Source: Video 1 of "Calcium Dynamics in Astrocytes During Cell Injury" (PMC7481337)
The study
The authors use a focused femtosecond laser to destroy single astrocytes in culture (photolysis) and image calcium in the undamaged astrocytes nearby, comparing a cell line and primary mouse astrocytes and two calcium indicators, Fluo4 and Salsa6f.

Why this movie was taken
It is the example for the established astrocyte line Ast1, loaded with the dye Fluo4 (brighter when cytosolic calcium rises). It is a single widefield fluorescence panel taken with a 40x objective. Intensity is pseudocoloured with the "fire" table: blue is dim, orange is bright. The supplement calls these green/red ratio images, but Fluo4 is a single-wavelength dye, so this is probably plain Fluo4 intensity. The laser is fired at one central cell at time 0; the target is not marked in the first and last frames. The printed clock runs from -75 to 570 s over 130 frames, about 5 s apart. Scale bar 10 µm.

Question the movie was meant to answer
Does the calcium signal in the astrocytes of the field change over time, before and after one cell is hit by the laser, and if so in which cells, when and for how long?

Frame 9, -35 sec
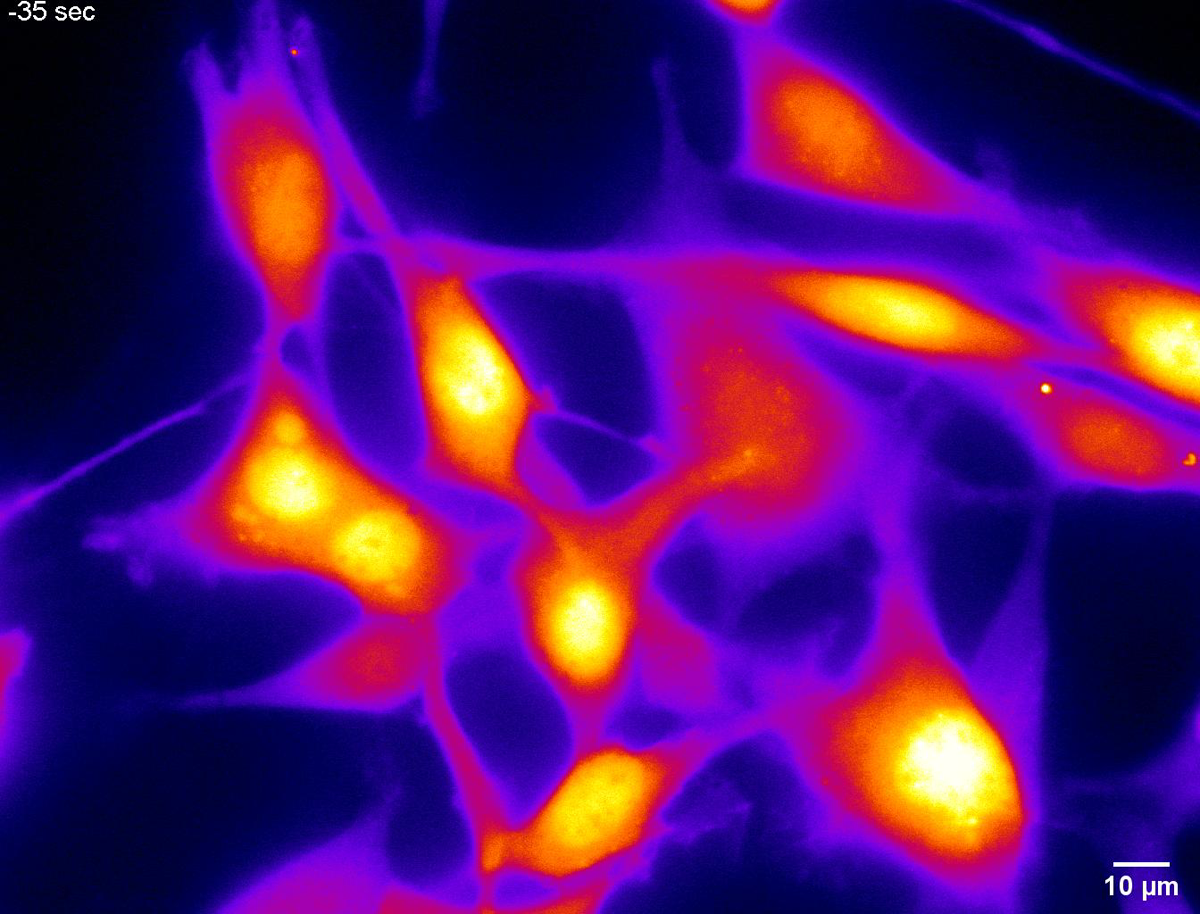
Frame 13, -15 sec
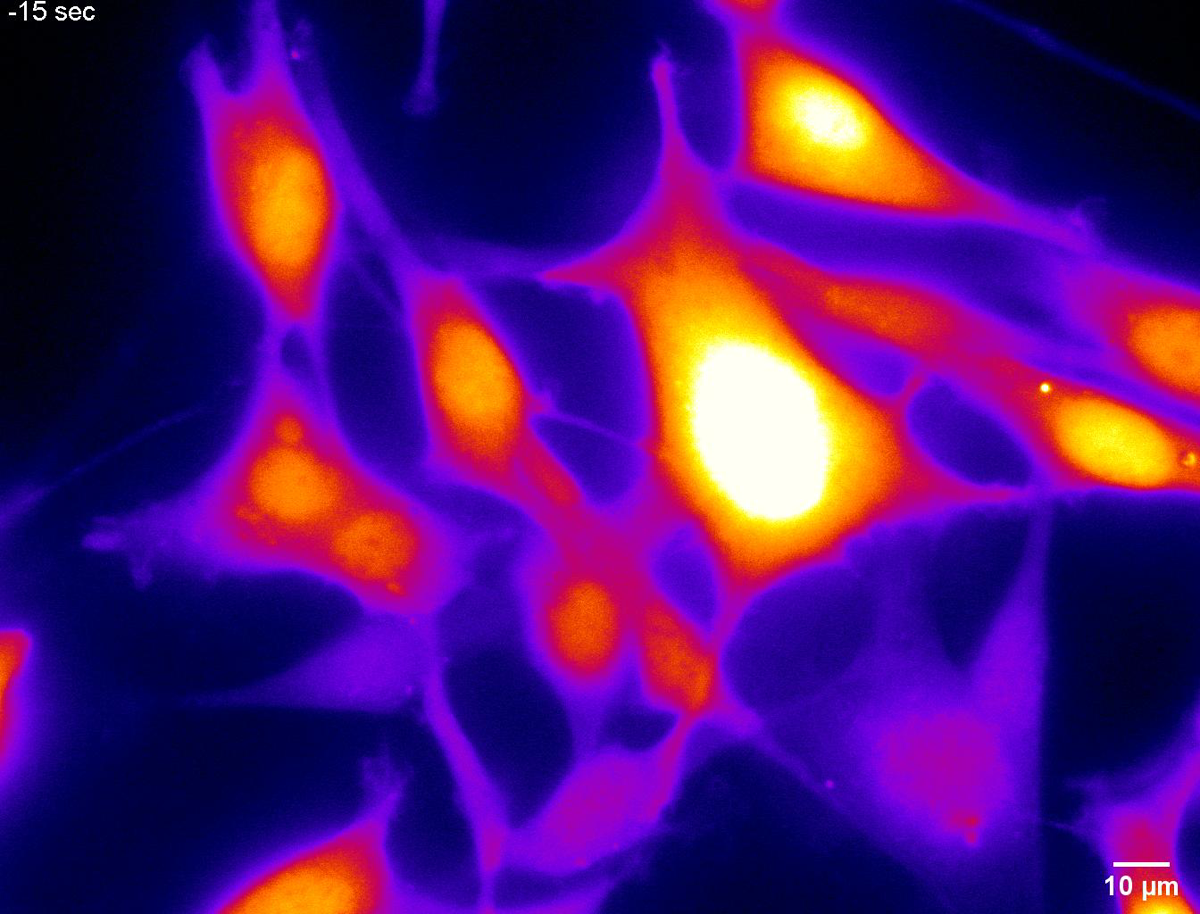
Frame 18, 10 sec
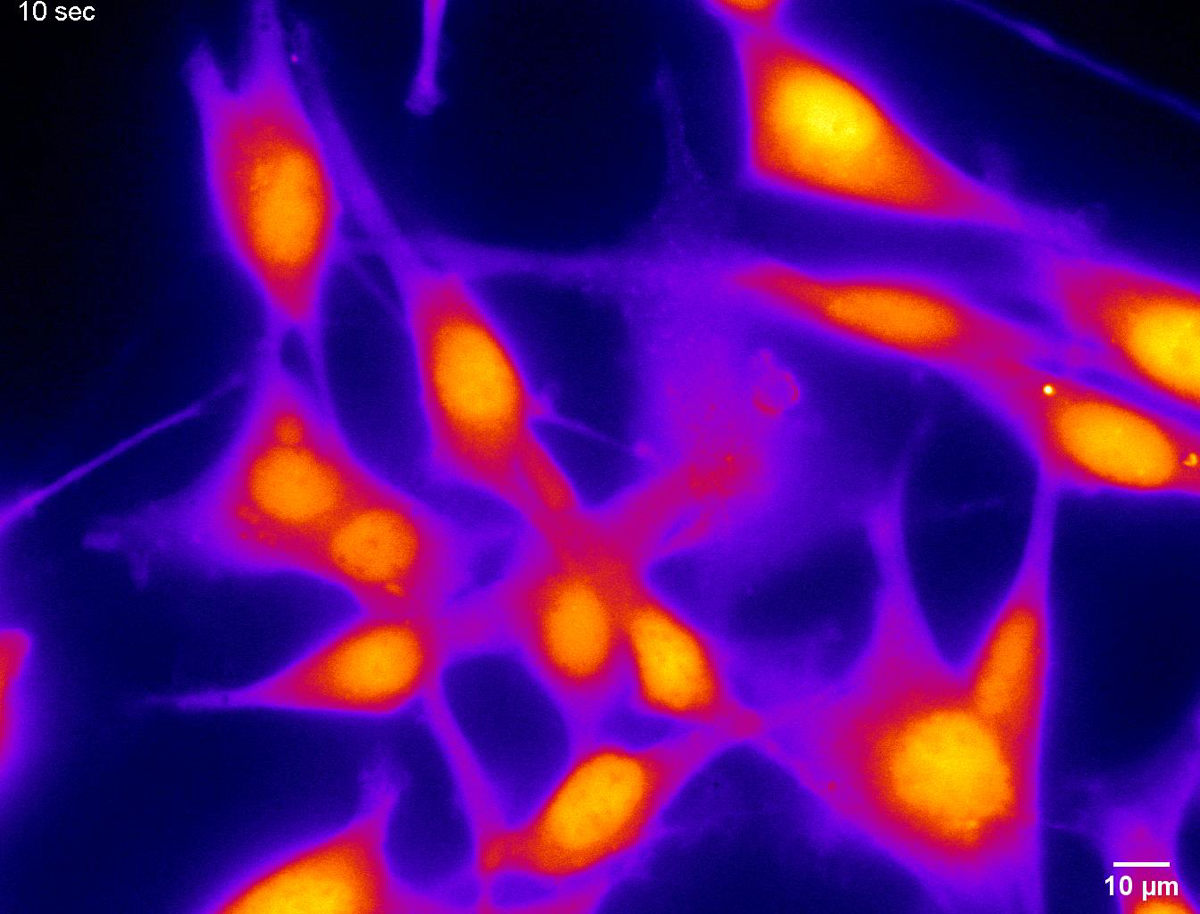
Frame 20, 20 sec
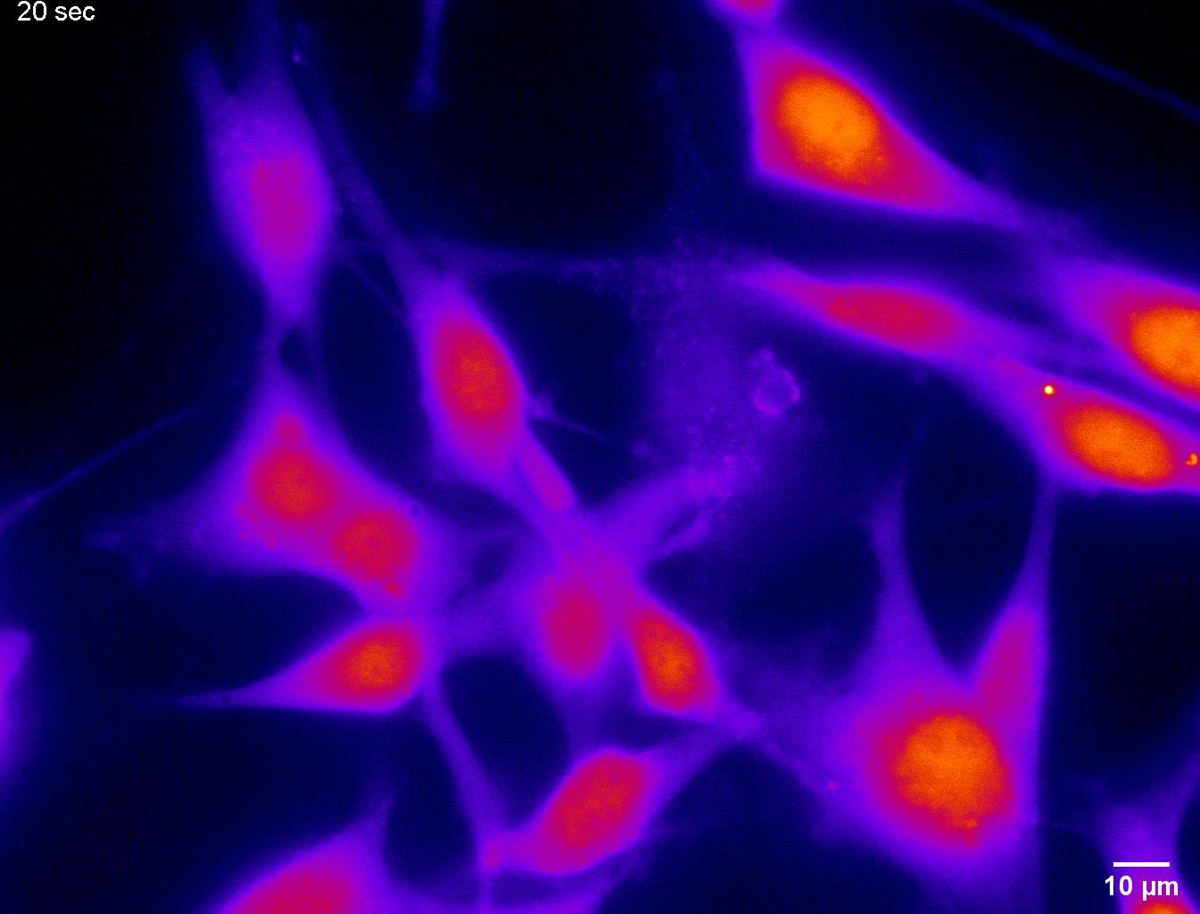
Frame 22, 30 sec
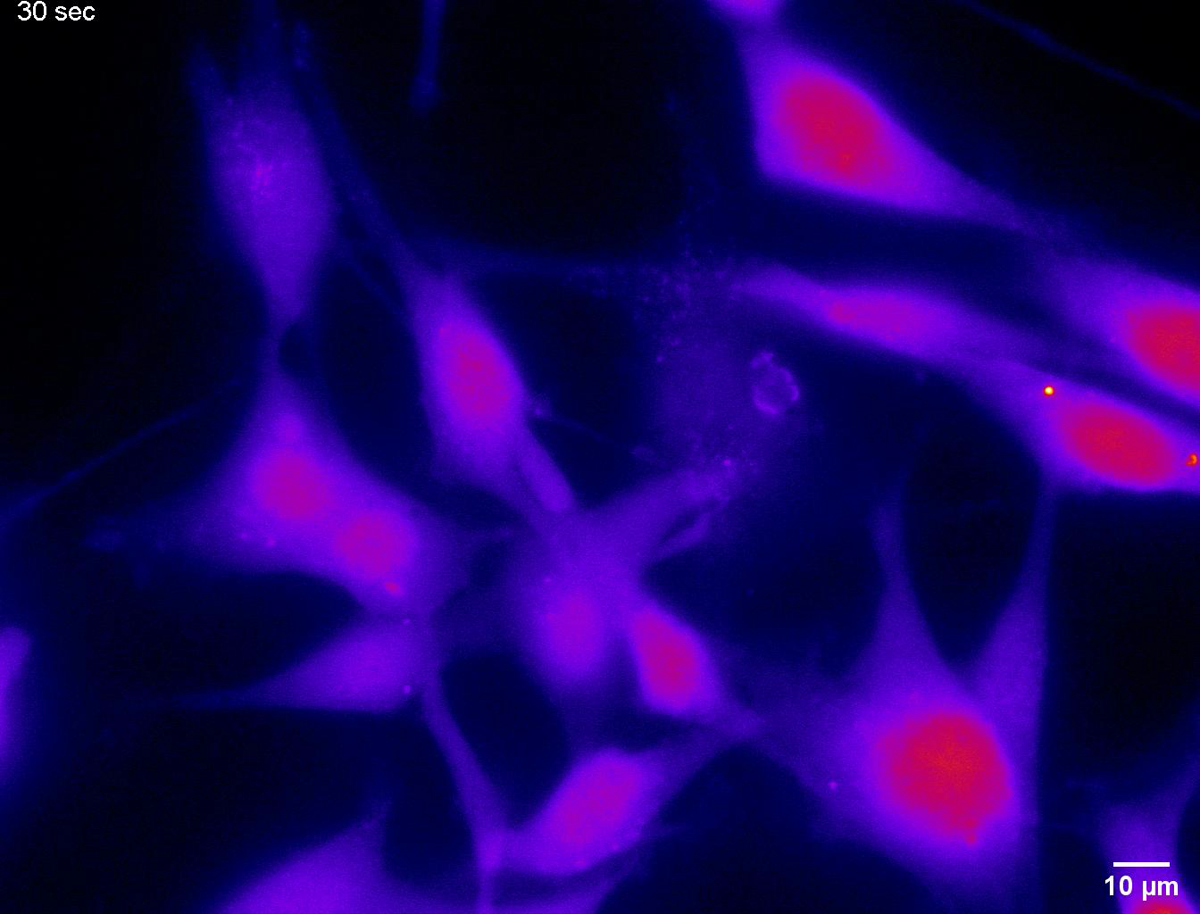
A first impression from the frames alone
A neighbour whose arm overlapped the target loses the far part of that arm and stays silent: possible sublethal injury. At -35 s this cell's bright arm reaches over the target toward its nuclear region. At 10 s the arm still shows at the dead cell's lower edge. By 20 to 50 s its far part is mostly a patch of grains, and later only a shorter stump is visible. The earlier notes found that this cell dims until about 85 s and then holds, with no transient. Together these suggest a torn or locally damaged arm, dye loss and membrane resealing. Resealing is known in wounded cells but is not shown here. Simple retraction, or recovery making a thin arm invisible, also fits.

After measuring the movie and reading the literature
A neighbour's arm slowly withdraws from a killed cell
After a laser killed one astrocyte, the one neighbouring arm seen lying over it faded back over minutes to a smooth stump; the grains left there belong mostly to the dead cell, and the neighbour's dimming does not by itself show that it was hurt.

First, what could not be tested: this movie has no dye-entry marker and no calcium-independent fill, so injury of the neighbour can be neither shown nor excluded. It is also one arm of one cell.

The arm is real. When its owner fires at -35 s it lights up with the soma and reaches over the cell that will be killed. It is not torn away at the hit: 5 to 30 s later it is continuous and smooth-edged. Over the following minutes the visible end moves inward by roughly 4-5 µm by eye. At the measuring station least affected by grains, contrast relative to the soma halves, from 0.33 at 180 s to 0.17 at 390 s, while the next station inward holds at 0.31-0.40. Stations further out fall earlier, but debris grains pass through them.

The patch of grains is mostly the corpse. Grains lie over the whole dead cell, and four matched patches shift by about 3.8-4.7 µm between 15 and 130 s; a target in Video 2 turns grainy in the same way. This is not a clean contraction: a debris ring stays still, and one of two live regions also shifts, with weak matches.

The signs offered for injury are mixed. The cell rises with the others at the hit (82 to 250). It is the lowest of 13 cells in relative dimming (0.54), in final ratio (0.29) and in end level, and has the second fastest decay. Rspindle, nearest to the target, is second in the two ratios. That agrees with mild damage. Yet a cell 87 µm away reaches 0.65 and decays faster, the late loss is within the range of the others, and the pre-hit baseline is probably too high because the cell was still falling beside a bright neighbour (inference). Only 2 of 13 cells, this one and the distant topL, have no later peak; small peaks are easier to miss in a dim cell.

In 1 of 5 other movies, Video 5, a thin link to a lysed cell vanishes and regrows while its owner stays bright. The laboratory has described leading-edge retraction, uncoupling and reattachment and loss of oscillation after a nearby death in Ast1. Withdrawal or detachment is the best account, about 60%; an arm too dim or thin to see about 23%; wounding with resealing about 12%. Fig. 1A shows this field without comment on the arm. Figs 3, 4, 6-9, 11, 12 and Image_2 were not opened.

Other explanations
(1) Arm present but thinner or too dim to see: about 23%. For: Fluo4 falls everywhere and debris lies over the tip. Against: at the cleaner station the loss is selective while the next station holds.
(2) Local wound, some dye loss, resealing: about 12%. For: lowest of 13 in relative dimming, final ratio and end level; second fastest decay; second cell in rank is the nearest one. Against: arm continuous for at least 30 s, no step loss, late loss within range, topL at 87 µm is close in f35/pre and decays faster. The pre-hit minimum of this cell was taken while it was still falling (98 to 64) beside a bright neighbour (218), so its baseline may be inflated (inference).
(3) Focus, drift or display artefact for the arm: under 5%; drift 0.4 px or less.

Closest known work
Nearest: PMC5927416 (opened by passages), same laboratory: a responder retracts its leading edge then migrates; astrocytes occasionally uncouple from debris and reattach; the shrinking corpse may pull on responders. Same: withdrawal or uncoupling at contact with a laser-killed cell. Differs: phase contrast in the passages read, not an overlapping Fluo4-filled arm.
PMC9364045 (opened by passages): in Ast1, oscillations stop or shrink after a nearby lysis, 0.033 to 0.020 Hz. Same: silence. Differs: no arm loss in the passages read.
PMC7481337 (source, opened): attached-cell calcium responses.
PMC3413670 (abstract only): repair in wounded and neighbouring MDCK cells; different system.
Left as new: only one more example, in Fluo4, of an overlapping arm withdrawing.

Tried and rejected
Half-height tip tracking: failed on debris grains. Grains as arm fragments only: rejected, as they cover the target and occur in Video 2. Dye leak from dimming: left open, not rejected; ranks are extreme but baseline is doubtful. Silence as unique: rejected, but only 2 of 13 cells (arm, topL) have no detected peak; my first draft wrongly counted UL and bottom, which have small ones. The detector does find clear peaks of 15-21 in Lbig1, Lbig2, BR and TR. Two scripts printed nothing and were rerun.

